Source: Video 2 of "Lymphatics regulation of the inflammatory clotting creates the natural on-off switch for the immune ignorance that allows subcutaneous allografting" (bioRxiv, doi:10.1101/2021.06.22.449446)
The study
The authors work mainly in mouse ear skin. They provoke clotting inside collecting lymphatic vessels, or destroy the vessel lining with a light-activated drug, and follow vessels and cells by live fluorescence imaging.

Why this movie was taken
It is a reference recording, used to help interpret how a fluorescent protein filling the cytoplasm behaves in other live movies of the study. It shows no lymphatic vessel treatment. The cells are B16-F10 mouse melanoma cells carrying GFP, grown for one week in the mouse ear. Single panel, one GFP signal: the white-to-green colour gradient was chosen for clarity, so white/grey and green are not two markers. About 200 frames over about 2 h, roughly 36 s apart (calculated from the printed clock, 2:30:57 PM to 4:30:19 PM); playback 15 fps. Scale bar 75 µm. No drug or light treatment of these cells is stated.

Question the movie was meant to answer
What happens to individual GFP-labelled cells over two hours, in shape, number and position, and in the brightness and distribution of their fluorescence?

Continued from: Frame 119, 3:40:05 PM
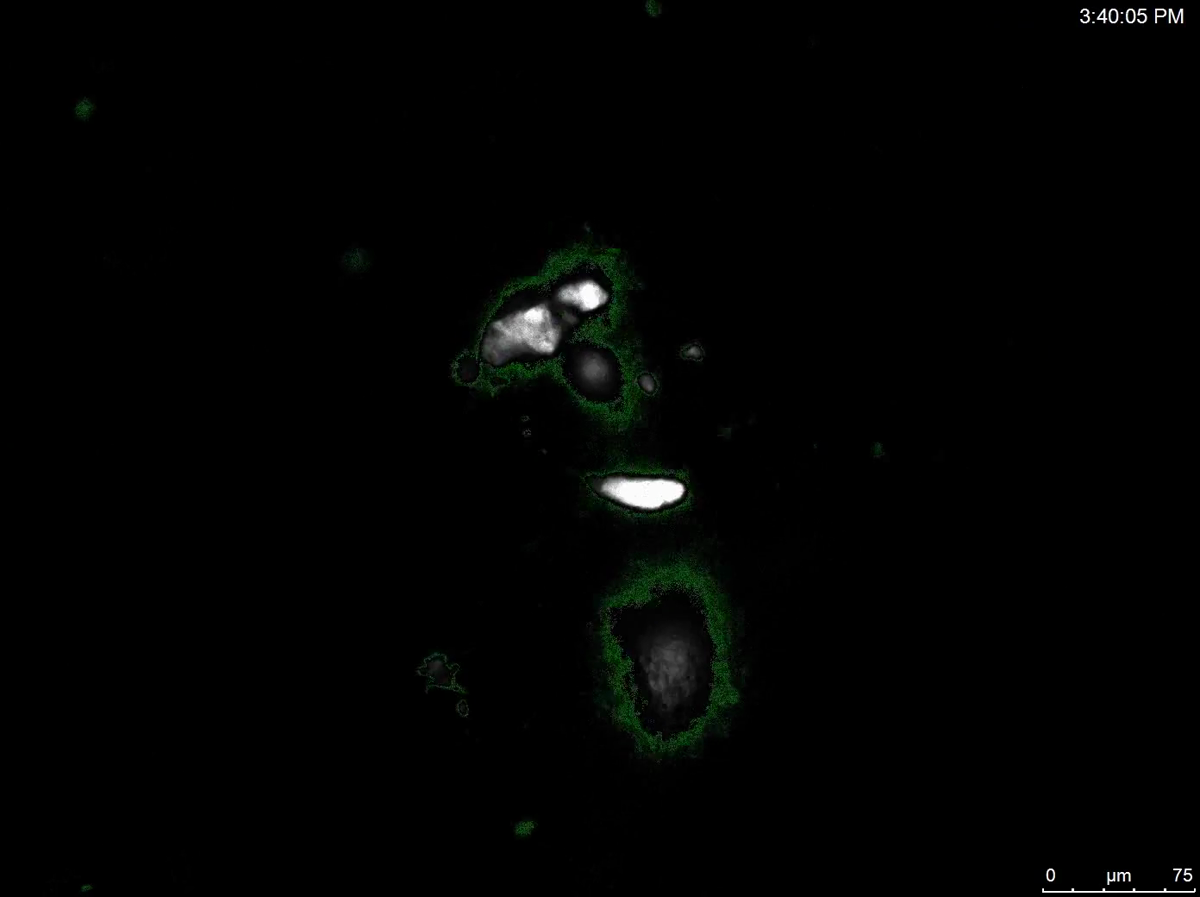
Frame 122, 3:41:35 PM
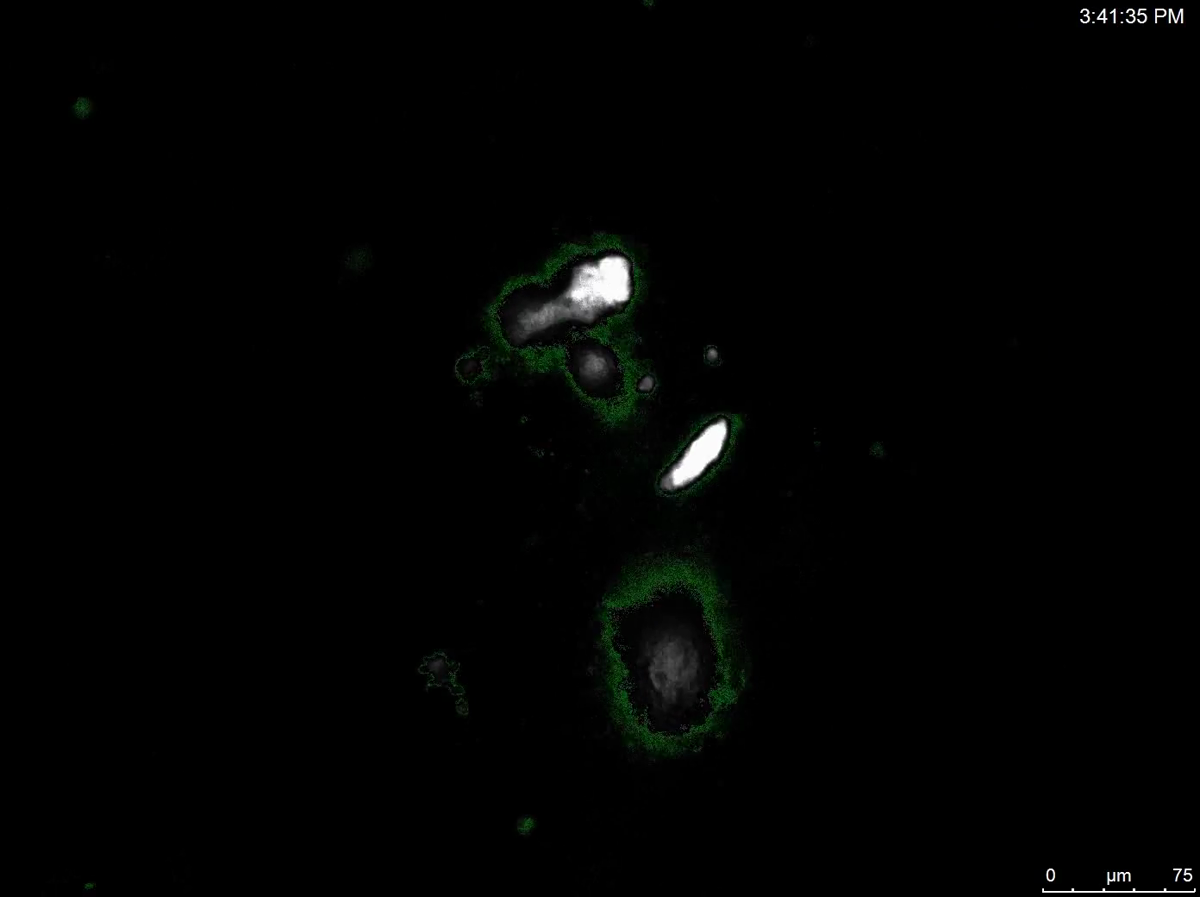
The freed melanoma spindle keeps moving, now as a fast, independent body. It pivots slightly in the first 30 seconds, then travels mainly along its long axis, about 30 µm in 90 seconds, becoming slimmer, with a dimmer trailing tip. Elastic recoil should fade within seconds, so recoil alone no longer explains its earlier jump. About 20 µm/min is fast for melanoma cells, so amoeboid squeezing or passive carriage by fluid are both possible. It stays saturated, with no visible leakage.

The dim body left behind is shifting its cytoplasm toward the bright upper body. Their gap fills by about 3:41, then the upper part enlarges and saturates while the opposite end becomes a dim, tapering tail. This suggests one cell whose parts were linked outside the focal plane, with its volume moving into the leading lobe; fusion or overlap of two cells could look similar. The large separate body stays steady, arguing against field-wide dimming.

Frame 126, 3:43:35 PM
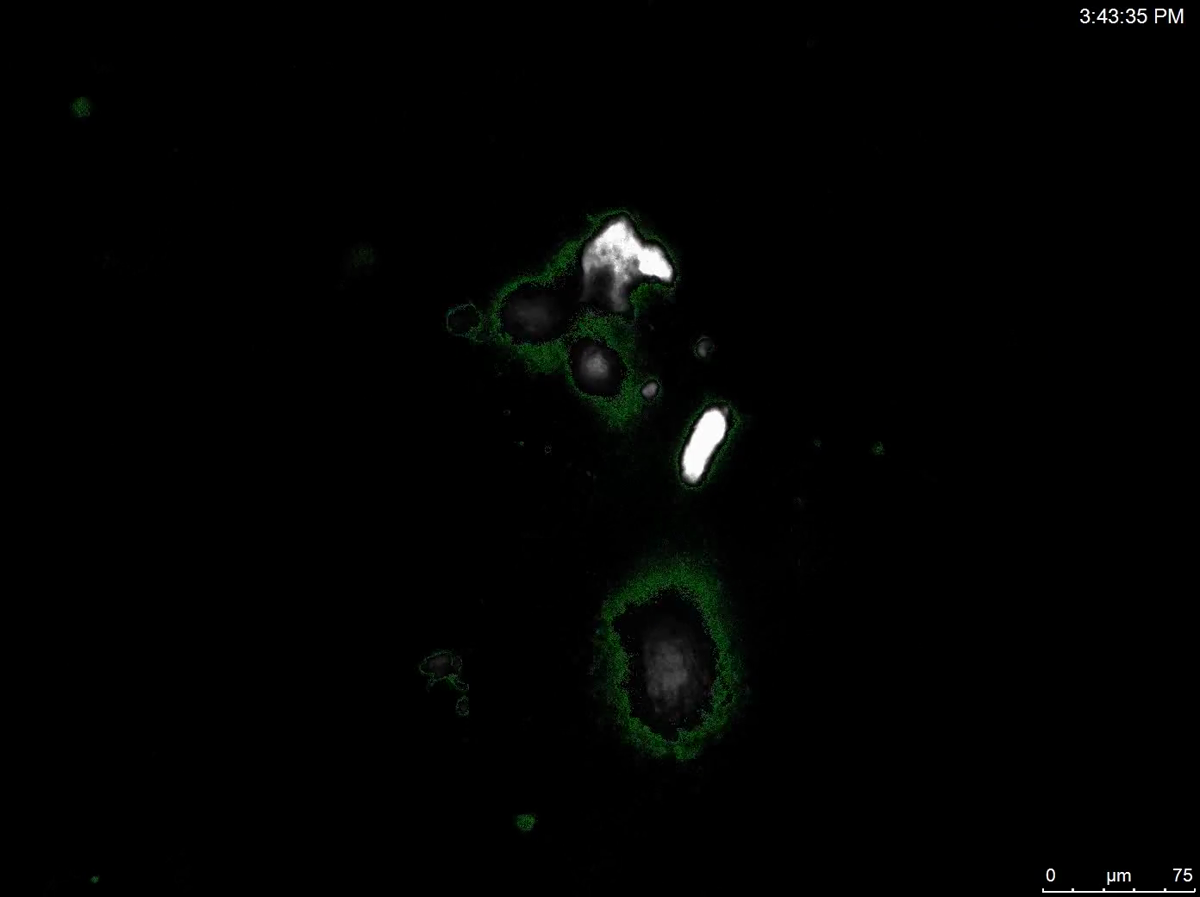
The upper melanoma cell is crawling off its dim neighbour, pulling its rear in while it extends lobes at the front. By about 3:42:35 the tail has narrowed to a faint strand and is soon gone, leaving a faint round body in place. Part of what I called the tail was therefore probably a second cell or remnant beneath it, although left-behind cytoplasm is possible. A lobe pushes out sideways by about 20 µm, fastest in the first minute; as it slows, a second lobe advances at the upper edge. Persistent, competing lobes suggest contraction-driven cytoplasmic flow steering an amoeboid cell, though blebs and actin-rich protrusions look alike here. The front stays saturated while the rear becomes mottled; its dark patches could be nucleus, vacuoles or thin regions.

The spindle slows sharply to a few micrometres per minute, pivots and shortens as its trailing end draws in. This fits active shape change better than steady fluid transport. It stays saturated, with no visible GFP drainage; the large separate body remains steady.

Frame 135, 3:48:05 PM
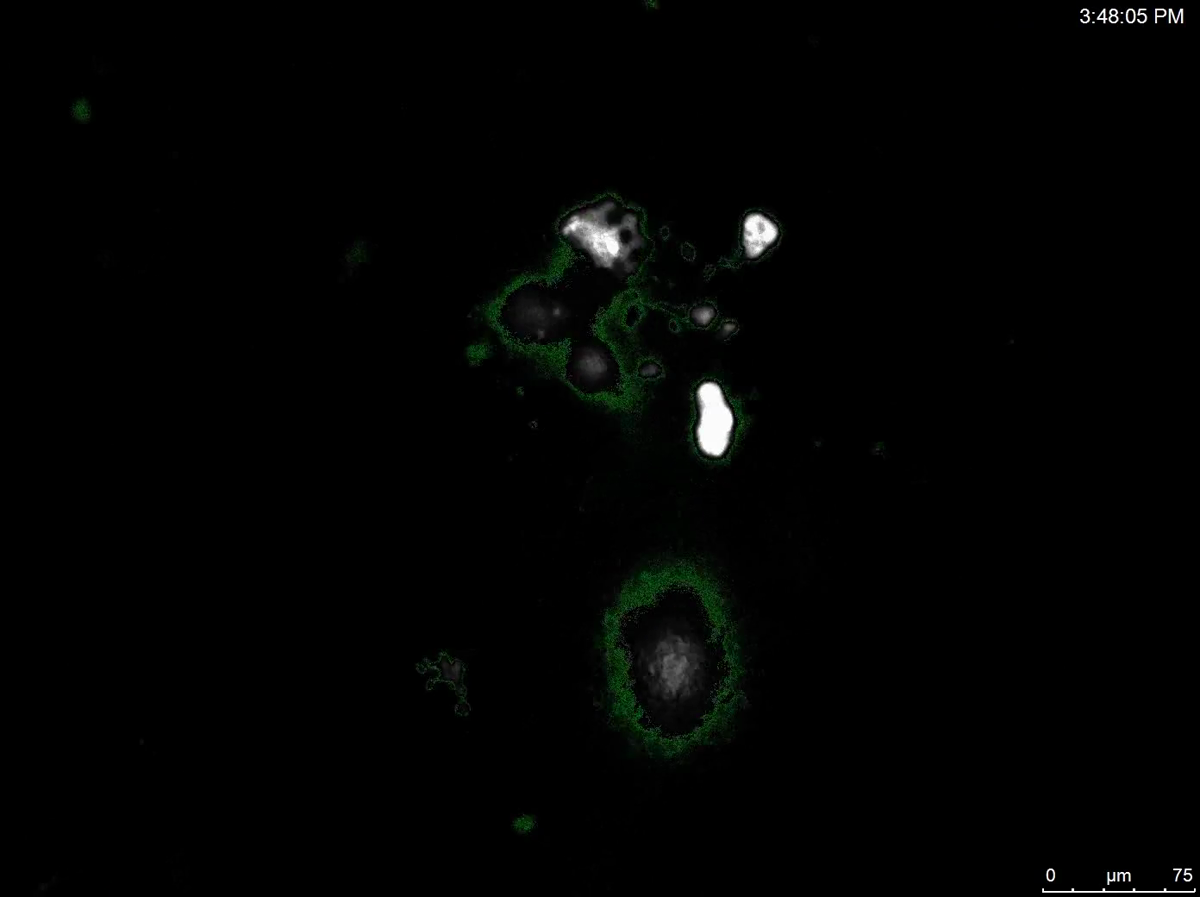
The upper melanoma cell sheds its side lobe, which becomes a second fast, independent body. The lobe has rounded up and nearly parted from the cell by 3:44:05, so my reading of it as a steering lobe needs correcting. It elongates and leaves at about 10 µm/min, narrows into two linked lobes by 3:47, then travels roughly 30 µm in the last minute and rounds up. That constriction could be passage through a tight collagen gap or incipient division.

The parent retreats the opposite way, dimmer and mottled, with rounded dark patches on the parting side, possibly vacuoles. Small bodies are left along the path, probably membrane-bound remnants. Both main pieces stay bright, so they probably resealed; some GFP loss is possible.

Repeated separation into pieces that keep their GFP suggests that the cell has begun apoptotic break-up, in which caspase-activated ROCK1 drives forceful contraction and blebbing [PMC8087448]. At about 16 µm across, the lobe is large for an apoptotic body, usually 1–5 µm [PMC12401683], so a living, motile fragment remains possible. It left the parent already saturated, which argues against a host phagocyte carrying engulfed GFP. The earlier spindle waists, shortens and shifts by 10–15 µm, still saturated.

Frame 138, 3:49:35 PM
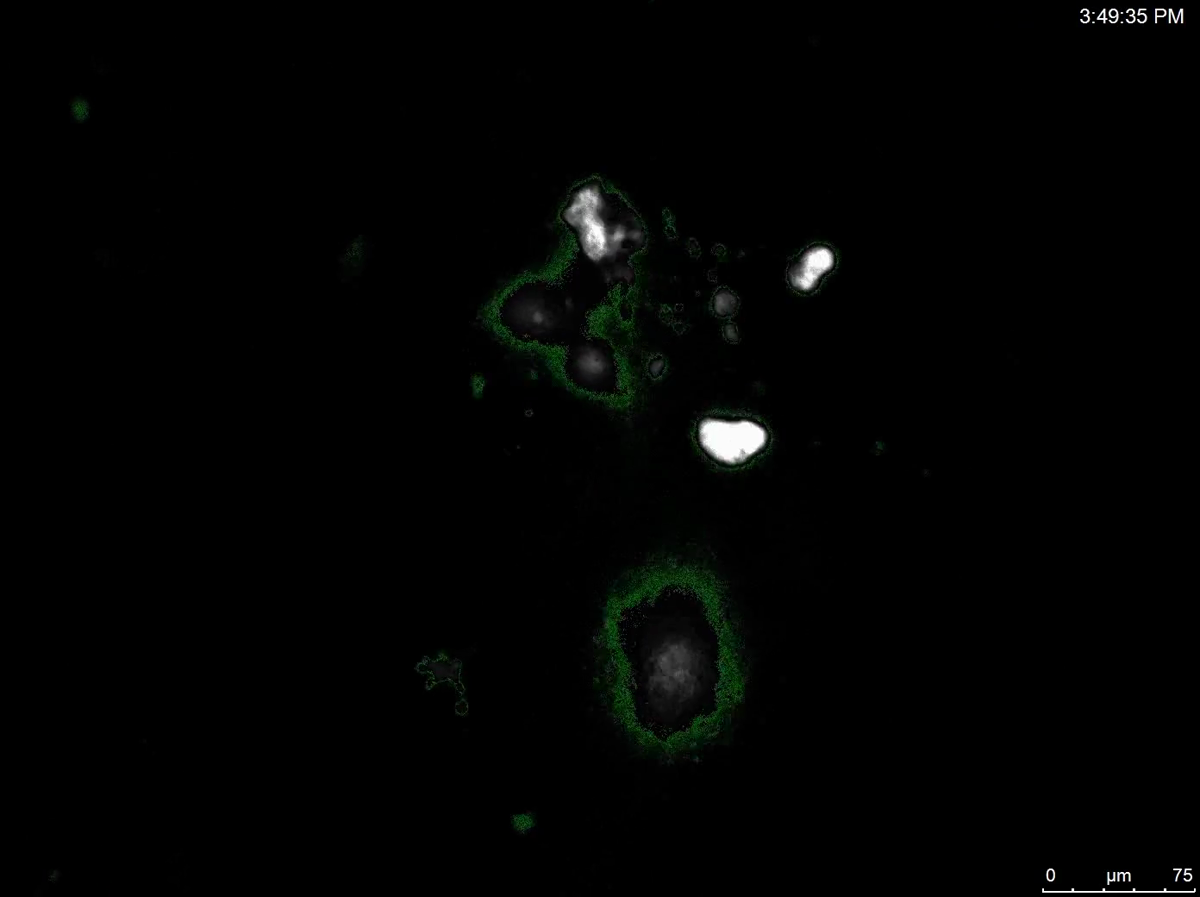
The detached melanoma pieces keep changing shape independently, which argues against a shared current carrying them. The smaller body stalls for about 30 seconds and becomes angular, perhaps pushing out competing lobes. It then elongates, turns and covers roughly 35 µm in a minute, ending waisted. That is very fast for a melanoma cell, so fluid carriage or a host phagocyte full of GFP remains possible. Meanwhile the larger spindle pinches into a dumbbell, draws its narrow end into a pointed tail and absorbs it, shifting only about 15 µm. This waist resolves without division, probably through cortical contraction or squeezing past matrix.

The parent gathers its bright cytoplasm away from the parting side, where dim patches spread inside a persistent outline. Vacuolation or thinning fits better than gross rupture. A remnant drifts about 13 µm while dimming and broadening, through swelling, leakage or defocus. Beyond the left-hand dim cell, a tiny particle travels steadily at about 10 µm/min, perhaps inside an unlabelled host cell.

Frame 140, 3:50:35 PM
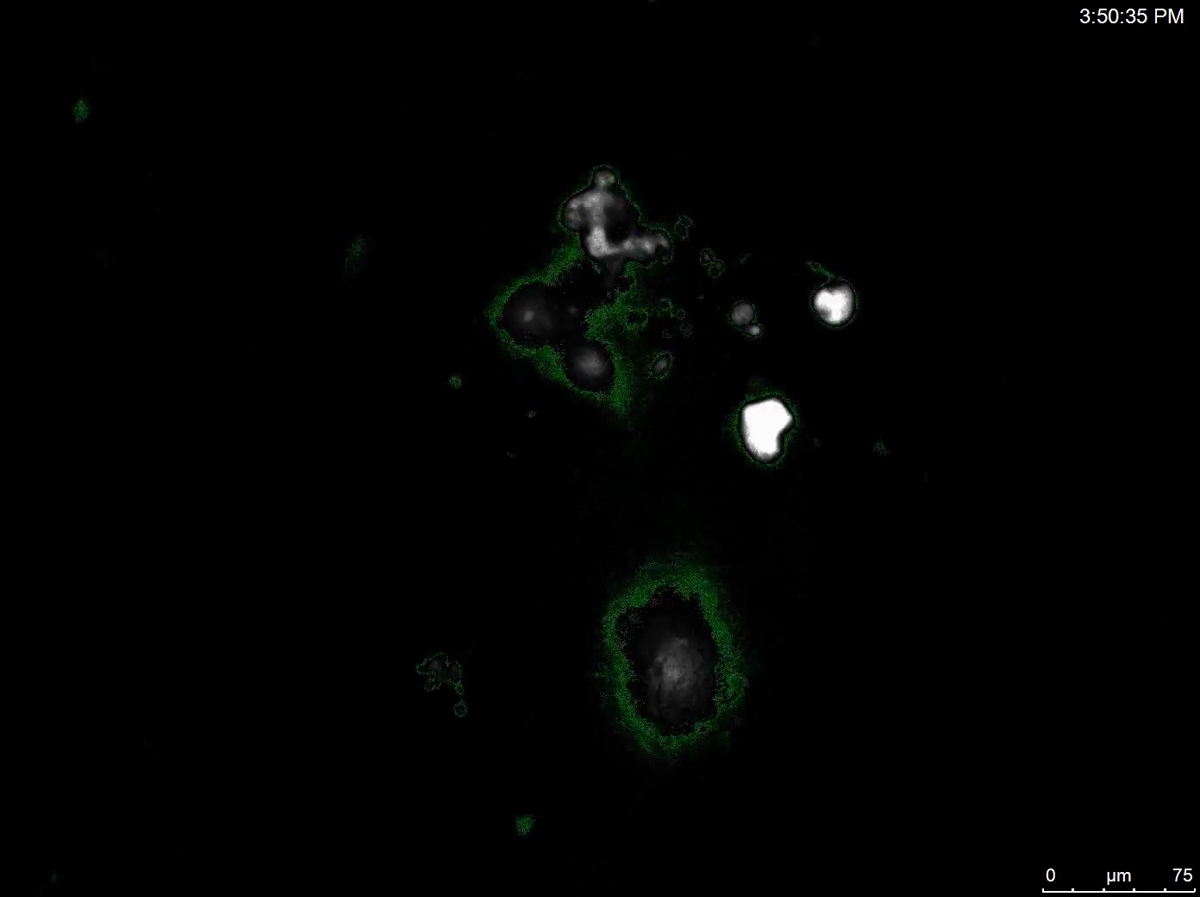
The two detached pieces keep steering separately, and both now show a front and a trailing rear. The larger one draws into a pointed tail while its body advances about 12 µm, then absorbs the tail, slows and becomes notched, which suggests rear contraction. The smaller turns sharply and covers roughly 25 µm in the last 30 seconds, ending rounded with a faint trailing strand, perhaps a retraction fibre. That polarity favours active crawling, though melanoma fragment and GFP-laden host phagocyte both remain possible. Both stay bright, without visible GFP drainage.

The parent pushes an arm about 10 µm past its old edge on the parting side and forms a small knob at the opposite end, probably a bleb. GFP now frames a rounded dark area, so a vacuole or displaced nucleus fits better than general thinning there.

The remnant and its small companion shift together by about 10 µm, and nearby specks drift similarly, so local fluid or tissue movement may carry debris. The companion brightens, making defocus a likely part of earlier dimming.

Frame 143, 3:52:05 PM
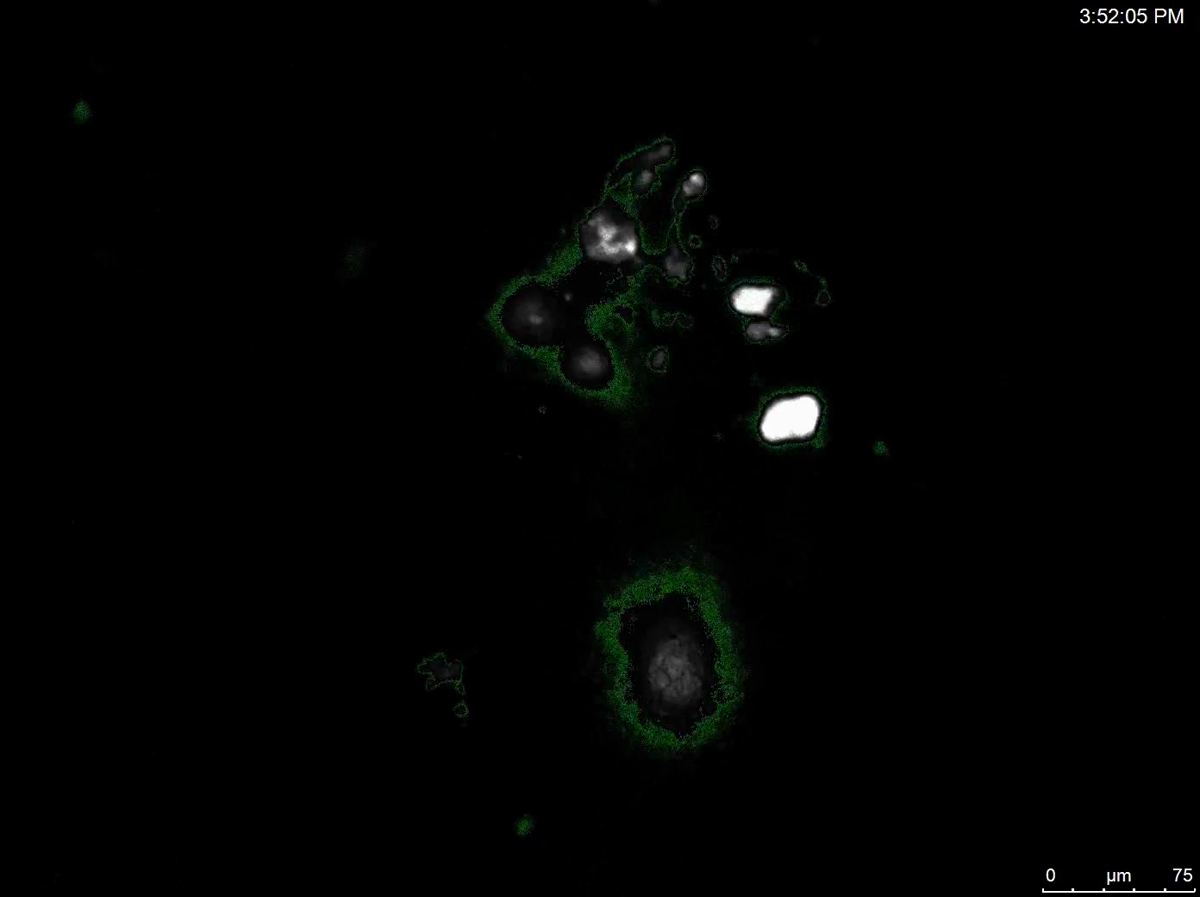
The upper melanoma cell is breaking into more pieces. By 3:51:05 its new arm is almost a separate body, joined by a faint base, and over the next minute it stretches into a dim, beaded strand with a brighter tip. The small knob elongates meanwhile into a dim upper lobe on a thin neck, so it was not a simple bleb. The remaining body rounds to a compact, mottled mass. This pattern resembles apoptotic disassembly: dying monocytes in culture also extend beaded strands whose beads shear off as apoptotic bodies [PMC4490561]. No caspase or nuclear marker tests it here, and unlabelled host cells could be pulling pieces away. A cleft opens roughly where I suggested a vacuole or nucleus, so that dark area was probably partly an indentation or an unlabelled cell.

The smaller free body turns back, accelerates after 3:51:05 and travels about 40 µm to the remnant, dragging a dim tail it then loses. The remnant shifts and flattens against it. Such reversal and contact could mean that a host cell is carrying or towing the piece, but no host cell or engulfment is visible. The larger piece fills in its notch and moves about 10 µm, still saturated, with no visible GFP drainage.

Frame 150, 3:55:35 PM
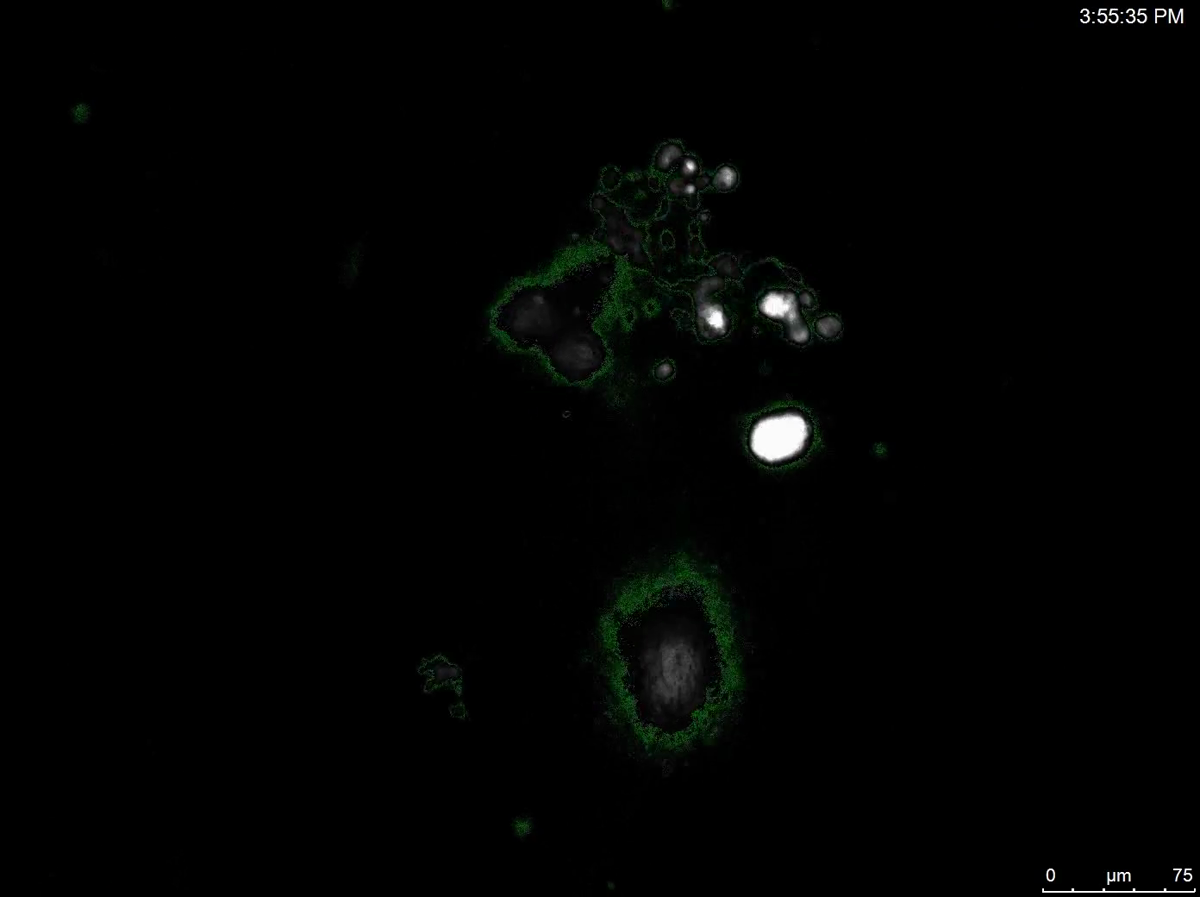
The compact remainder of the upper melanoma cell leaves its site, so it is not just a passive residue of break-up, as I implied. It stretches toward the smaller free body by 3:52:35, and its brightest part then travels in short lobed steps, roughly 60 µm in 3.5 minutes. Faint, patchy material stays behind, probably shed membrane-bound pieces or a second, dim cell. This speed is extreme for melanoma but ordinary for leukocytes, which crawl at about 17–25 µm/min in mouse ear dermis [PMC3581585]. Yet the moving part can be followed continuously from the parent cell, so an uptake step would have gone unseen. Contractile pieces of a dying cell, or unlabelled leukocytes towing them, both fit.

The upper strand resolves into separate rounded bodies, as expected when unstable tethers pinch and reseal. The smaller body repeatedly changes shape beside the drifting remnant without visibly engulfing it. Its signal falls from saturated to uneven, through spreading, depth change or some leakage. The larger piece rounds up, moves little and stays saturated, so its membrane is still closed. The two left-hand cells look dimmer and blurrier at the end, perhaps from defocus.

